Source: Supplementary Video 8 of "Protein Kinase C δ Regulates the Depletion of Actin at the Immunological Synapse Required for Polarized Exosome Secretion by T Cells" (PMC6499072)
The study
The authors put human Jurkat T cells together with antigen-presenting Raji B cells so that they form immune synapses, and test what protein kinase C delta (PKCδ) does in vesicle traffic, exosome secretion and actin organisation. Some Jurkat clones have PKCδ knocked down; others are controls.

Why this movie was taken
It follows actin and multivesicular bodies (MVB) in the same live cell. The Jurkat cells are control clone C3 (control shRNA), co-expressing GFP-actin (green) and CFP-CD63 (cyan, MVB reporter; CD63 can also be at the plasma membrane). Raji cells are labelled with CMAC (blue), pulsed with the superantigen SEE and attached to fibronectin-coated chamber slides. Left panel: transmitted light plus CMAC; middle: GFP-actin plus CMAC; right: CFP-CD63 plus CMAC. Widefield time-lapse fluorescence, 60x objective; the methods describe deconvolution. The printed clock runs from 0 to 97 min over 40 frames; what 0 min corresponds to is not stated. No scale is given for the file. If arrows appear, the authors added them: white relates to the synaptic contact and its actin, yellow to MVB.

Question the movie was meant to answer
Do the distributions of actin and of CD63 vesicles in the T cell change around contact with a Raji cell, and if so where and when?

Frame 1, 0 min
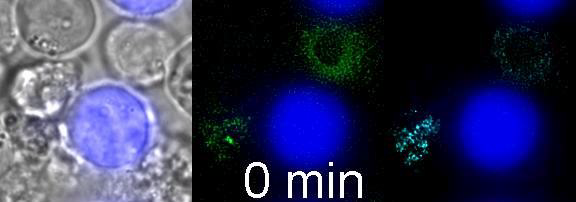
A T cell that expresses two reporters sits between two superantigen-loaded Raji B cells, one just below it and one at the edge of the field. SEE bridges MHC class II on the Raji cell to the Jurkat T-cell receptor, so contact can trigger signalling without a specific peptide. In T cells generally, this first drives F-actin assembly at the contact. Actin then clears from the centre into a peripheral ring, while the centrosome moves toward the synapse and brings multivesicular bodies, whose fusion releases exosomes [PMC7890359]. PKCδ is proposed to act in this sequence; this control clone, with PKCδ intact, provides the reference behaviour.

At 0 min the T cell's actin looks unpolarised. The cell is round, and GFP-actin fills the cytoplasm around a dark, eccentric nucleus, with no actin band on either Raji-facing side. GFP-actin reports monomer as well as filament, so the diffuse signal is probably largely unpolymerised actin. CFP-CD63 is faint and scattered. Transmitted light, however, shows granules gathered on the flank that faces an unlabelled neighbour, so MVB may lie there outside the fluorescence plane. Close apposition to the lower Raji cell is not yet evidence of a mature synapse.

A ragged, granular body beside that Raji cell carries bright CD63-channel puncta and patchy GFP signal. It may be a damaged transfected cell or autofluorescent debris, so I would not read it as polarised MVB.

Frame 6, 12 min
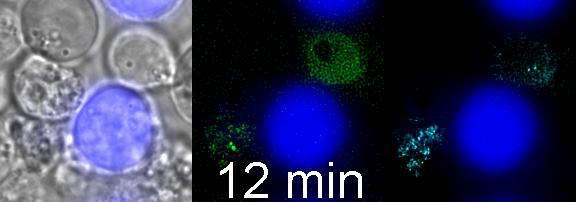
The T cell has not yet assembled a synapse with either Raji cell. GFP-actin shows no lasting Raji-facing band: its cortical rim sharpens all round at 7 min, then cytoplasmic signal dominates again, so this is probably general cortical remodelling.

Its CD63 compartment is harder to place. A compact CD63 focus appears on the side toward the upper Raji cell at 7 min but is gone by 10 min, and small puncta then lie at the outer flank, away from both contacts' centres. Granules in transmitted light shift about but stay in that outer half of the cell throughout. The main MVB pool may therefore sit on the flank, largely outside the fluorescence plane, and the apparent movement of CD63 may be real transport, the whole cell turning, or focus. The dark GFP-excluding area ends up smaller and opposite the puncta, which fits a turned cell or a different plane through the nucleus.

The granular body beside the lower Raji cell is probably a reporter-expressing cell, perhaps damaged, rather than debris. When the plane changes at 10 min, its dense puncta give way to faint curved GFP and CD63 outlines on opposite sides, as expected of a cell surface.

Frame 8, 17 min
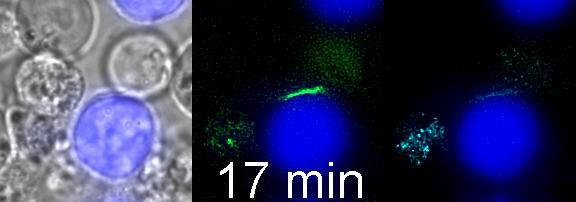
The T cell now has its first strong candidate for a synapse, on the lower Raji cell: a sharp GFP-actin band, absent at 15 min, follows the Raji surface at 17 min. TCR signalling to WAVE and Arp2/3 is known to build such sheets within minutes, so this is probably rapid local polymerisation. The band reaches sideways beyond the rounded T-cell body, where transmitted light shows a thin crescent over the Raji cell. This suggests a spreading lamella, although its link to the T-cell body is not resolved.

The T cell's diffuse GFP-actin had already dimmed by 15 min, as the cell tapered toward the Raji cell, so the loss is not simply monomer drawn into the band. A focus change could explain the dimming and may also have revealed an existing band.

CFP-CD63 forms a faint matching line without puncta, probably plasma-membrane CD63 or GFP bleed-through. The flank puncta have left the fluorescence plane, but granules in transmitted light still lie on the flank away from the actin band. Actin has therefore probably concentrated at the contact before the vesicles turned toward it.

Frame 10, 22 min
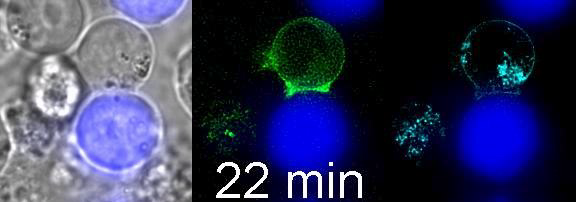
The T cell has now built a mature-looking synapse on the lower Raji cell. By 20 min its body had slid over the 17 min actin band, so that band was probably its own leading lamella. GFP-actin then ruffled strongly at both edges of the contact and in a protrusion on the T cell's flank. By 22 min the ruffles have shrunk and the interface is flat, with two bright actin edges joined by a thinner line. Seen side-on, this fits a peripheral ring with partial central clearing, probably as Arp2/3-driven spreading gives way to contraction and central depolymerisation.

CD63 vesicles form a large cluster on the Raji-facing side but off-centre and short of the contact, matching transmitted-light granules; a smaller group sits by the flank protrusion. MVB polarisation therefore looks partial. Blurred CD63 signal was already on that side at 20 min, so the sudden clarity is partly focus, and the puncta missing at 17 min were probably out of plane. CD63 also outlines the plasma membrane.

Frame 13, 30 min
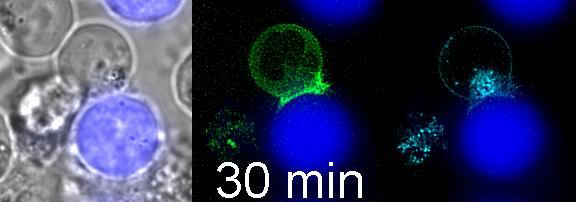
The T cell now completes the polarisation that was only partial at 22 min, bringing its MVB up to the synapse. The CD63 cluster lies about 30° off the Raji direction at 22 min, about 10° at 27 min and none by 30 min, when it abuts the Raji-facing interface. Two movements contribute about equally to this alignment: the cluster swings within the cell, and the cell body slides round the Raji cell by some 15–20°. The cluster also moves outward from mid-cytoplasm toward the contact, and granules in transmitted light follow the same path, so this is not just refocusing. In T cells, dynein anchored at the synapse pulls in the centrosome, and in Jurkat cells MVB travel with it [PMC7890359]; that probably happens here, though the centrosome is unlabelled. The flank protrusion and its CD63 group are gone from view by 25 min.

The actin synapse meanwhile wraps around the Raji surface, with lamellar skirts at both edges at 25–27 min. By 30 min the contact is narrower and its skirts lopsided, taller on the side the MVB came from. GFP-actin still runs across the interface, so central clearing is incomplete or hidden side-on. CD63 haze near the contact could be lamellar membrane or blurred vesicles; it does not show exosome release.

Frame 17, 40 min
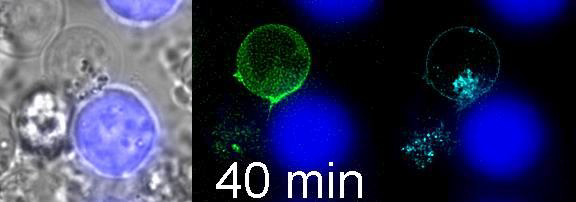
The T cell keeps its MVB polarised while its actin contact is remodelled, so polarity toward the Raji cell now looks sustained rather than transient. At 32–35 min GFP-actin skirts still grip both edges of the contact while the middle falls to about half the edge signal, with the CD63 cluster just behind the gap. This is good evidence for a peripheral ring seen side-on, with a thinned centre through which MVB could reach the membrane. By 37–40 min the skirts have drawn in and a continuous thin band crosses the contact again, so the clearing does not last or has left the plane. The contact is about a quarter shorter than at 30 min, and a pointed process remains at the edge nearer the granular body. The T cell shifts along the Raji surface that way, probably through local lamellar retraction and regrowth.

The CD63 cluster loosens and swings past the contact axis, to about 25° on the side toward the granular body, and sits slightly farther back as the actin band closes. It stays Raji-facing, as do granules in transmitted light, probably held by a synapse-docked centrosome. A new small flank protrusion carries actin and faint CD63. The cluster is not clearly depleted, so exosome release remains unproven. The more uniform cytoplasmic GFP-actin may partly reflect a focus change.

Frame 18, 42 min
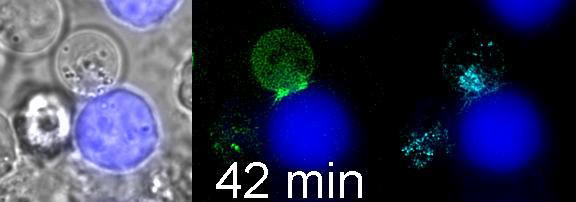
The T cell keeps its synapse and rearranges its actin from the continuous band of 40 min into two edge accumulations, a broad GFP-actin wedge nearer the granular body and a smaller one opposite, with fine spikes at both. These are probably regrown lamella and filopodia, or retraction fibres left as the edges pull in; still TCR signalling at the contact would sustain such repeated assembly. Between them the signal falls to about 60% of the edges, much as at 32–35 min, so partial central clearing may have reopened. The renewal is modest: contact actin is only back to about its 37 min level, roughly half or slightly more of the 25–27 min peak. The cell body also rocks back along the Raji surface, away from the granular body, by about a quarter of its radius.

The MVB cluster stays compact and just behind the thinner stretch of actin. Faint CD63 streaks fan from it along the contact near the spikes, so they are more likely CD63-bearing membrane or GFP bleed-through than released exosomes.

Focus has clearly shifted, since granules and cell outlines sharpen in transmitted light. This could explain the smaller T-cell outline, the lost cortical rim and flank protrusion, and the scattered CD63 puncta at the far pole. It may also have created the split appearance of the actin.

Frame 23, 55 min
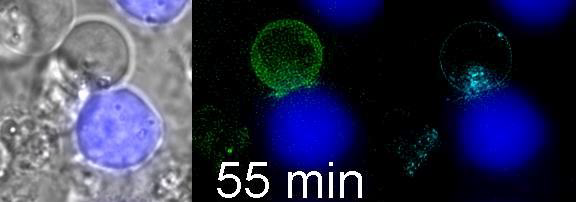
The T cell now settles into a quieter synapse: its MVB stay docked at the Raji cell while actin no longer spreads strongly over it. The edge accumulations of 42 min are gone by 45 min, leaving a weak line, a brighter thin one at 52 min and only a diffuse patch at 55 min. Actin is therefore modest where CD63 vesicles are densest. This fits local depolymerisation that gives MVB access to the membrane, although a cleared centre is not resolved.

The plane changed again at 45 min: the cortical rim returns, and the CD63 cluster blurs at 45–47 min, when contact actin also drops abruptly. That step is thus partly optical. At 50–55 min, however, the puncta are sharper again and contact actin is still low, so a real decline is likely.

The CD63 cluster broadens against the interface, with dark granules alongside. It persists, so release remains unproven. CD63 also rims the plasma membrane, and a few puncta recur at the far pole, so polarisation is strong but incomplete. The refractile neighbour rounds out a smooth lobe, then elongates beside the synapse: it may be motile or blebbing, and need not be dying.

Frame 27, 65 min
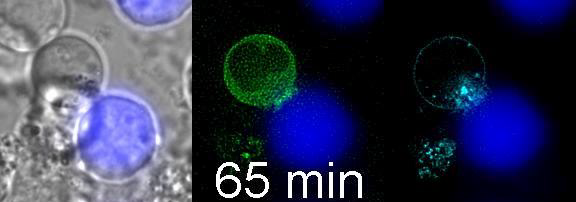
The T cell now swivels around its synapse without losing polarity. Its body lifts slightly by 60 min, leaving GFP-actin as a narrow foot on the Raji cell. It then shifts sideways along the Raji surface, by about 20° round that cell between 60 and 65 min and fastest after 62 min. The CD63 cluster and transmitted-light granules swing to the flank that now faces the Raji cell, staying within about 15° of its direction. The thick cytoplasm around the cluster moves with them and the nucleus stays on the opposite side. The simplest reading is that the whole cell turns with its attached face kept on the Raji cell; a synapse-docked centrosome that steers the vesicles would look similar, and neither it nor microtubules are labelled.

By 65 min actin forms a compact patch at the contact, overlapping CD63 haze, and no cleared centre is visible. Contact actin is about a third of its 25–27 min level although CD63 puncta are as sharp as then, so the footprint has really shrunk from the early spread lamella. The CD63 cluster, broad at 60–62 min, regains a bright core at 65 min, by regrouping or refocusing; release remains unproven.

The refractile neighbour carries a large smooth bleb at 57–60 min, then wedges in beside the synapse, and may be mechanically displacing the T cell.

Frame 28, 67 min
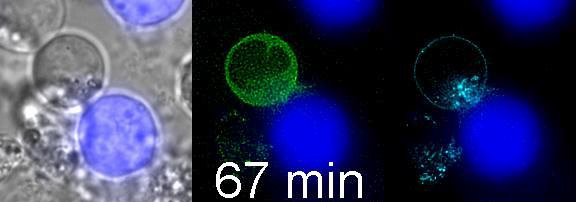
The T cell pauses its swivel and keeps its MVB docked, while its actin contact loosens. Its body and the Raji cell hardly move over these two minutes, so the sideways shift that ended at 65 min has stopped. The compact GFP-actin patch becomes a diffuse zone with a faint fringe reaching along the Raji surface away from the granular body. This is probably a small new lamella as the patch disassembles, though the plane has shifted too.

The CD63 cluster stays at the contact, but its single bright core gives way to several smaller puncta, some spread up the adjoining flank, and dark granules there sharpen in transmitted light. The total CD63 signal does not fall, so this is not visible discharge: MVB may be dispersing locally around a docked centrosome, or refocusing may be resolving them. CD63 signal along the fringe matches actin, so membrane or bleed-through is likelier than released exosomes.

The refractile neighbour still lies against the T cell and the Raji cell, although its bright edge beside the synapse has changed shape. It may be holding the T cell in its new position, so the pause does not show whether the swivel was active or pushed.

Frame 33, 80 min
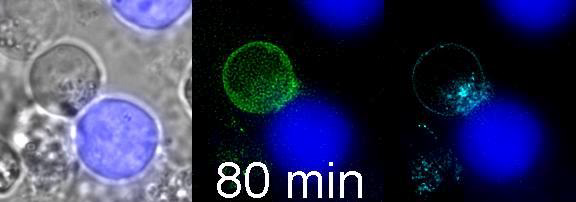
The T cell keeps its synapse and renews actin at one edge, so the loosening at 67 min was temporary rather than the start of detachment. GFP-actin is still diffuse at 70 min, then gathers at the contact edge farther from the granular body by 72 min. It forms a small pointed protrusion at 75 min and a thin band along the Raji surface at 77 min. By 80 min this has relaxed into a broader patch up the adjoining flank. These are probably short rounds of local polymerisation and retraction under continuing TCR signalling; the cell does not spread again as it did early on, and no cleared centre is resolved.

The MVB cluster stays docked behind this active edge. It blurs, reappears as separate puncta, and at 80 min has a bright core slightly back from the interface, with smaller vesicles reaching toward it. Granules in transmitted light keep the same polarity. Regrouping around a centrosome or refocusing could explain the reshaping; neither shows exosome release.

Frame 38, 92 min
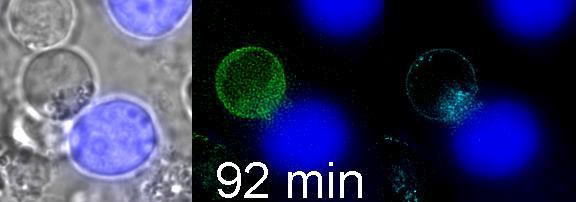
The T cell keeps its MVB at the Raji contact while its actin goes through another small, brief round of assembly, now mainly at the opposite edge from the 80 min patch. GFP-actin is brightest at the contact edge nearer the granular body at 82 min, with a weaker focus at the other edge. A short pointed process forms on that brighter side at 85–87 min, then the contact fades to diffuse haze by 90–92 min. This fits weak continuing TCR-driven protrusion and retraction; no cleared centre is resolved.

The CD63 cluster has a bright core at 82 min and again at 87–90 min and blurs at 92 min, while transmitted-light granules stay Raji-facing, so defocus is likelier than discharge. A punctum lies at the far cortex at 82 min and two are bright at 90 min. They may be a minor unpolarised pool, near where an unlabelled round cell, possibly a non-expressing Jurkat, comes up against the T cell. The main cluster does not turn toward it, which suggests antigen-directed polarity.

By 92 min the granular, reporter-positive cell has moved away from the pair, and the T cell holds its contact without it.

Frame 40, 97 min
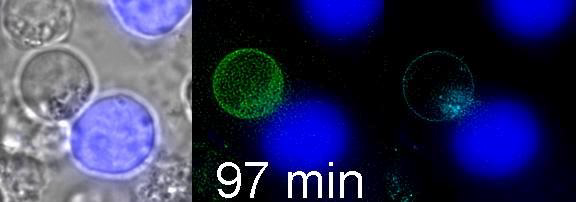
The T cell ends the movie still polarised toward the lower Raji cell, with its MVB docked but little actin assembly left at the contact. GFP-actin stays a diffuse haze there, without the pointed processes of 85–87 min, while the cortex keeps its rim. MVB retention therefore does not seem to need a prominent actin band, and is probably maintained by a docked centrosome and microtubules, both unlabelled.

The CD63 cluster sharpens and broadens along the contact side at 95 min, with a bright core and a few puncta up the flank, then looks smaller and dimmer at 97 min. Dark granules remain packed there, so a focus change or regrouping is likelier than discharge. The far-cortex puncta have faded by 97 min.

Overall, actin accumulated at the contact first (17 min), CD63 vesicles docked by about 30 min, and they stayed for over an hour. This one control cell shows lasting MVB polarity, but neither exosome release nor PKCδ's role.

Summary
A T cell that recognises SEE on a Raji cell converts local receptor signalling into whole-cell polarity: cortical actin builds and reshapes the contact, and MVB are brought up behind it. Here the Jurkat cell starts with diffuse, unpolarised GFP-actin (0–15 min). CD63 looks faint and scattered then, but transmitted-light granules already sit on an outer flank, so most MVB were probably out of the fluorescence plane. Actin lines the lower Raji cell at 17 min, and by 22 min two bright edges flank a thinner interface, as expected of a peripheral ring seen side-on. CD63 vesicles are then about 30° off the contact direction and reach it by 30 min, partly by moving within the cell and partly because the cell slides round the Raji cell. The contact centre thins to about half the edges at 32–35 min, refills at 37–40 min and thins again at 42 min. Actin then falls to small pulses (52, 72–87 min) and haze at 97 min. The MVB stay Raji-facing throughout, even as the cell swivels at 60–65 min. A docked centrosome probably holds them, but it is unlabelled. Focus steps, notably at 20–22, 42 and 45 min, alter apparent intensities, but granules support the lasting vesicle polarity.

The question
Yes, both distributions change, but the movie answers only partly. Actin accumulates at the lower Raji contact at 17 min, is strongest at 20–32 min, and has roughly halved by 40 min. It is about a third of its 25–27 min level at 65 min, when CD63 puncta are equally sharp, so the decline is not only focus. CD63 vesicles are off-centre at 22 min, against the interface at 30 min, and still there at 97 min. The order, actin before MVB docking, is likely, because granules are still on the flank at 17 min. In cytotoxic T cells, actin clears within 1 min and granules arrive after 6 min [PMC4448150]; this Jurkat cell is slower, about 13 min from actin band to MVB alignment. Partial central clearing is supported at 32–35 min, with the MVB just behind the gap, but no ring is seen face-on. Exosome release is not shown, and one control cell cannot reveal PKCδ's role. A companion recording (Video 9) shows a weaker, brief actin contact in one knockdown cell, but exposures may differ.

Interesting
1. The MVB keep facing the Raji cell as the T cell swivels (60–65 min). Nucleus and cytoplasm turn too, so the whole cell may rotate with its attached face, or vesicles may be tethered to the synapse. I am confident of the polarity, not of the mechanism. Labelling centrosome and microtubules, then adding nocodazole or inhibiting dynein after docking, would test this.

2. The MVB stay docked after the actin band fades, while small actin pulses recur at the contact edges (72–87 min). Maintaining polarity may need less F-actin than establishing it. Confidence is low to moderate, because focus varies and GFP-actin also reports monomer. Volumetric imaging with an F-actin probe, and Arp2/3 inhibition before versus after docking, would test this.

3. The contact centre seems to open, close and reopen (32–35, 37–40, 42 min) with MVB nearby, which could make repeated windows for vesicle access. Confidence is low, because 42 min is a different plane. Face-on imaging of F-actin with a pH-sensitive CD63 reporter of fusion would test this.

